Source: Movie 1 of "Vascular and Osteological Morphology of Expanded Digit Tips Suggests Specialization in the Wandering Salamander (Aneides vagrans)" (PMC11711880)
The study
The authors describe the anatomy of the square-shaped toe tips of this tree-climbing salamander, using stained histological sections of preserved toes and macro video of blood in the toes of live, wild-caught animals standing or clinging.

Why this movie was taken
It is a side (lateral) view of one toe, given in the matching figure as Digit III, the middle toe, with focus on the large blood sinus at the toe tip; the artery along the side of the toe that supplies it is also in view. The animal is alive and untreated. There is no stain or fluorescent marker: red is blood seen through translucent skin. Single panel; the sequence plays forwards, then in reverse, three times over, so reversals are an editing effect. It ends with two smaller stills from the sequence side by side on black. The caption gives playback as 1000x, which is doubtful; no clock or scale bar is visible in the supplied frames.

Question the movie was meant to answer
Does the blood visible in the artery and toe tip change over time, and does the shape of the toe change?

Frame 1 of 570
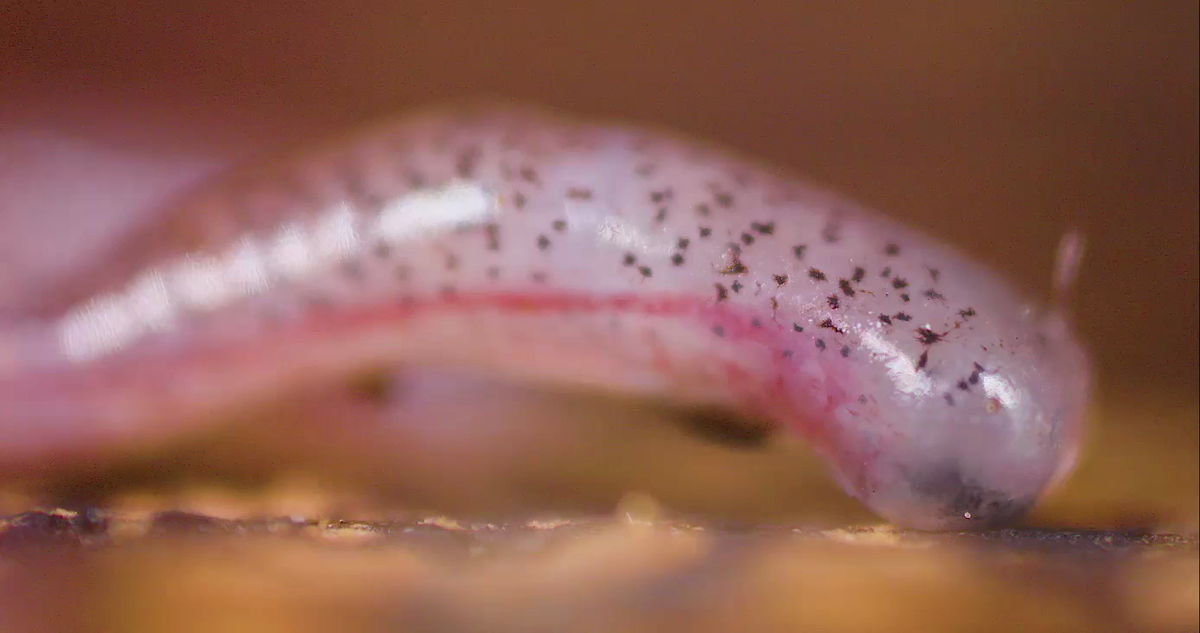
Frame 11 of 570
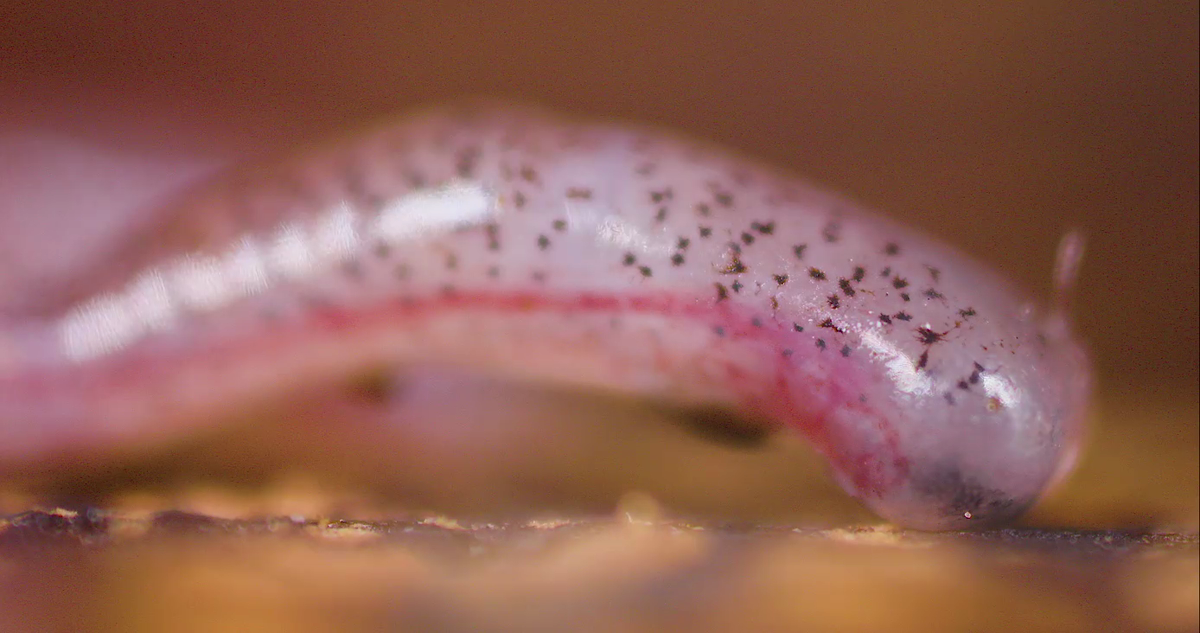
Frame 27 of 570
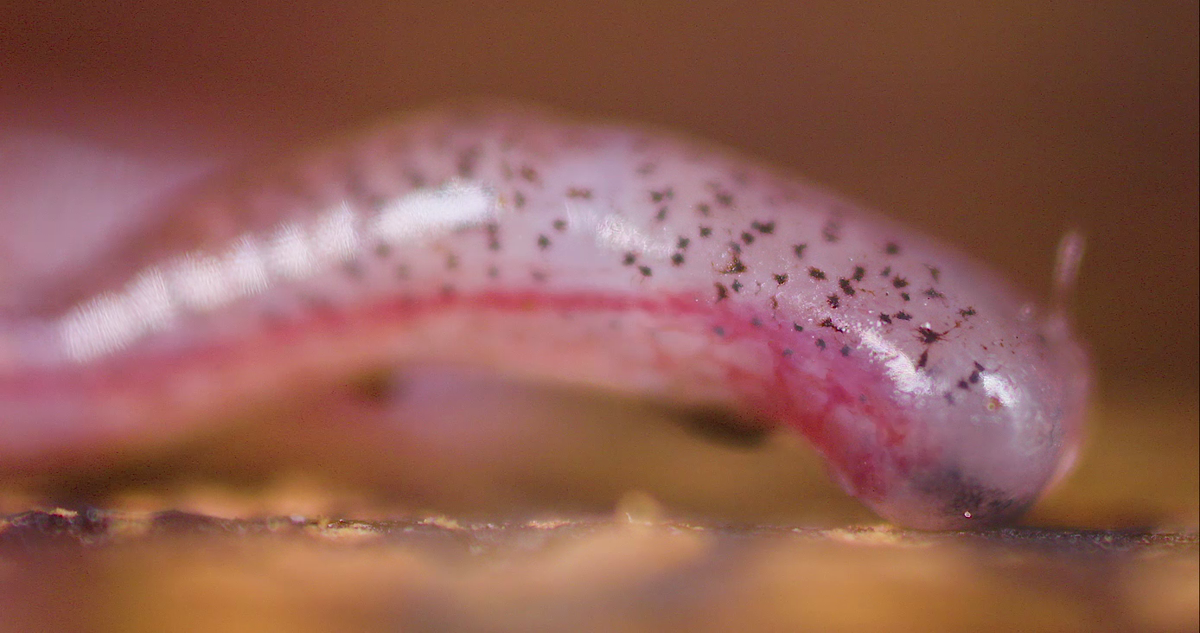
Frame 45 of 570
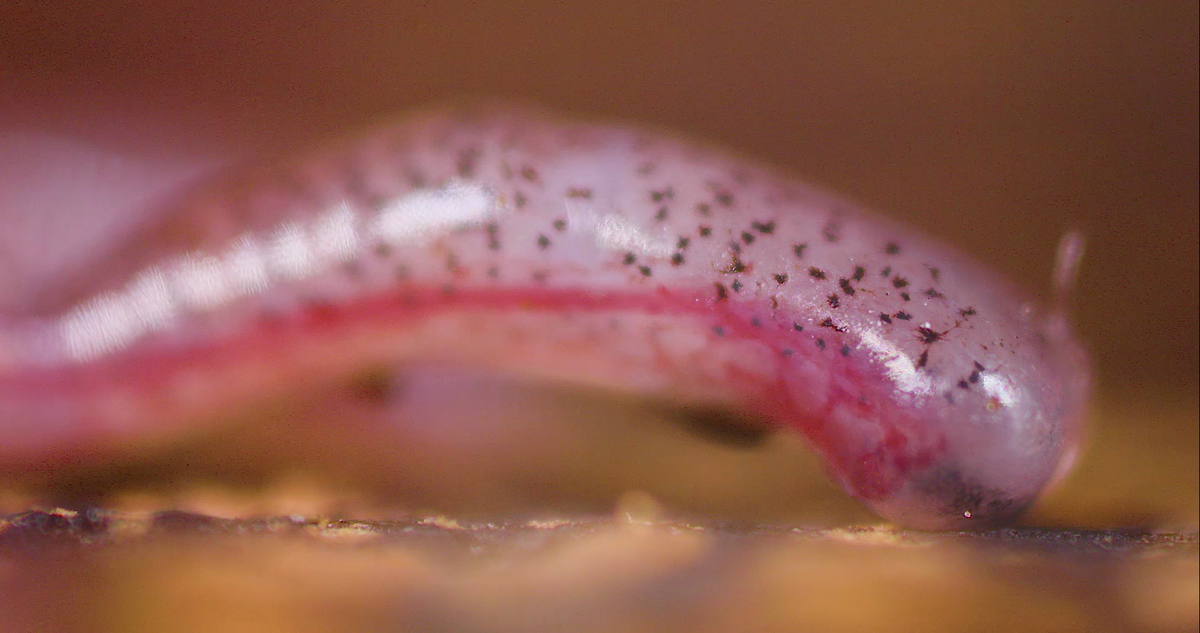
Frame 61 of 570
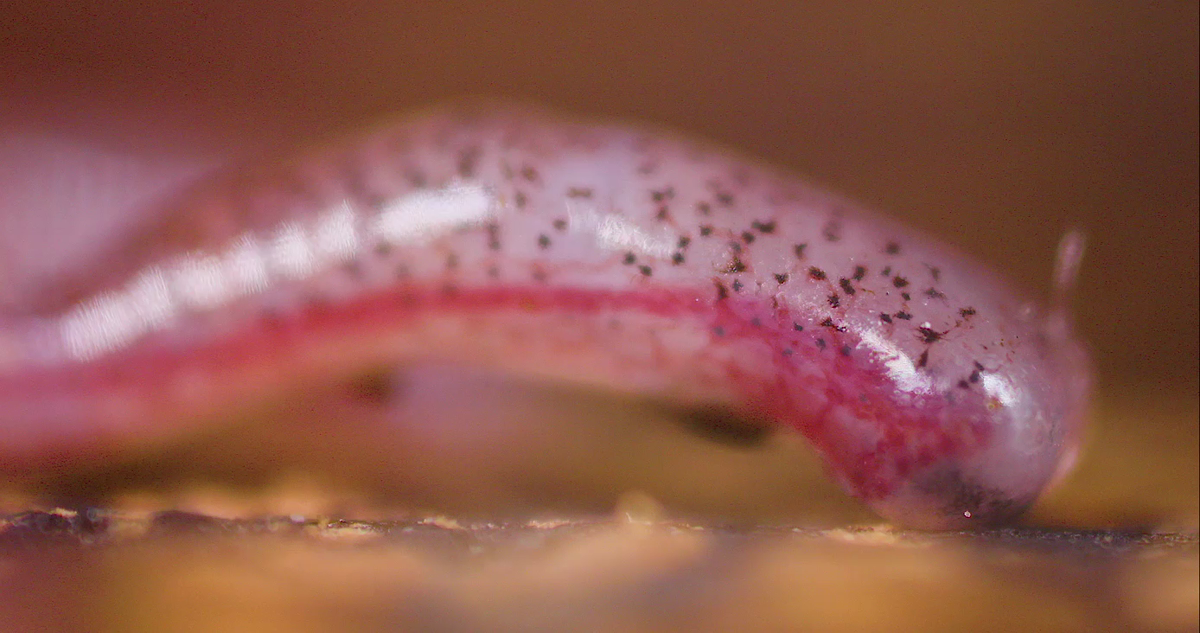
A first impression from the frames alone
Toe tip fills strongly with blood with no visible change in posture or contact. Frames: between frame 1 and about 62 the bed behind the contact area goes from nearly empty to engorged, while arch, contact point and melanophore pattern stay fixed. Established: compression can blanch vascular tissue, so load is the obvious passive explanation. Inference: with visible geometry constant, a change in arterial tone, upstream flow or venous drainage is more likely than squeezing at the contact. The tip may therefore be a blood space the animal can fill while standing still. Force itself is not visible, so a slight unloading or a small change in muscle tension remains possible.

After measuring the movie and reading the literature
Salamander toe tip reddens while standing still
In one filmed toe of a resting wandering salamander, the tip fills with blood while its outline and contact with the wood change by about a pixel or less, as the authors already show, and what drives the filling cannot be read from the movie.

The test that would settle the cause, measuring force or flow during filling, cannot be run on these movies. The one timing pattern that hinted at a cause also failed to repeat in the paper's ventral movie: it was clear in 1 of 3 sinus sides and reversed in another.

The filling itself is secure. In this resting salamander's middle toe, tip redness, ln(R/G), climbs from 0.40 to 0.82 by frame 61 and levels off, while background and wood change by less than 0.01. The difference image traces artery, skin network and sinus, as added blood should. It is one event, replayed.

Posture is nearly constant. Pigment cells on tip and dorsum rise 0.8-1.1 pixels, the contact spot 0.2 and the sharper wood about 0.3. The ventral outline of the tip moves 0.4 pixel or less, although the same measure detects synthetic swelling of 3% and 5%. The authors' 5% expansion did not appear as edge motion; perhaps the red border was measured (inference).

In this event the pad starts to redden at frame 5, the artery at 16-19 and the proximal shaft at 22-24, whether colour ratio or green alone is used. That would suit local release of the pad, or closure of its outflow, rather than an artery opening upstream. Against it, in Movie 2 the right shaft begins at frames 17-85 and its sinus at 263, and the left side gives no clear order. Either route may therefore operate. Whole-toe and foot reddening, uncertain playback direction and noisier artery boxes also count against a firm reading.

Movie 2 repeats the still-tip filling in its left sinus: redness rises 0.405 while the tip moves at most 0.25 pixel, but the toe base creeps 2.25 pixels and toe-off follows. A still tip thus does not prove constant load.

The source paper already holds the finding. Figure 6 shows this toe drained and engorged about 25 s apart; trials were motionless for 10 s before toe-off, and redness rose toward it; the Discussion proposes flow control, and the abstract links filling to substrate pressure. The graphical abstract and histology add no timing. Searches found no closer independent case.

Verdict: observation confirmed; filling at nearly fixed geometry supported in one toe; vascular tone, inflow, outflow and unloading not separated. The finding is ordinary relative to its paper.

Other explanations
1. Arterial tone release or upstream inflow (part of the first reader's preferred family). FOR: artery, shaft and foot redden too; near-constant geometry; in Movie 2 right the shaft leads the sinus. AGAINST: in Movie 1 the pad leads artery and shaft; colour is not flow, so inflow through a pale artery remains possible. About 35%.
2. Reversed presentation: the first leg could be a draining event run backwards. FOR: the movie is a palindrome. AGAINST: caption says forwards first. About 10%.
3. Warm-up or body-wide flush after leaving the chilled container, mentioned by the paper. FOR: whole-toe reddening. AGAINST: unequal timing of the two sinus sides in Movie 2. About 15%; overlaps with 1.
4. Lighting, exposure or focus artefact. AGAINST: flat background and wood, vessel-shaped difference map. Under 2%.
5. Gross squeezing or visible change of contact. AGAINST: about 1 px motion. Small force changes are not excluded, and Movie 2 shows a still tip on a creeping toe.

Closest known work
Nearest: PMC11711880 (opened), the source: same toe, same filling, same flow-control idea; it stresses toe-off and expansion. What is left as new is only the pad-before-artery order in one event. PMC6107968 (opened, passages): tree-frog review; blood pressure might modify pad curvature and stiffness; no filling in a standing animal described there. PMC7751017 (opened, passages): capillary network as cushion only. PMC13286359 (opened, passages): salamander climbing; matches only in its reference list, including Raygoza and Staub 2025 on the A. lugubris sinus, which was not accessible. Known only through the source's text: Krogh, Harrop and Rehberg 1922 on sequential filling and draining in frog toes; Russell 1981 on gecko sinuses; Barnes et al. 2011; Diefenbacher 2008.

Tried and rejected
Pad-before-vessel order as a general rule: rejected, 1 of 3 sinus sides, one reversed. Exposure or colour drift: rejected by flat background and wood. Repeats as replicates: rejected, later cycles mirror the first. Single-frame registration of the wood: too noisy, replaced by averaged frames. Outline swelling of the tip: not found, with synthetic swelling as positive control. Artery widening by FWHM: not found in mid toe; fixed-colour thresholds do widen, but the surrounding tissue reddens too, so they do not measure diameter. One failed script was repaired as a check. Searches on frog toe filling, vasomotion, fingertip blanching and gecko sinuses gave no closer independent case.

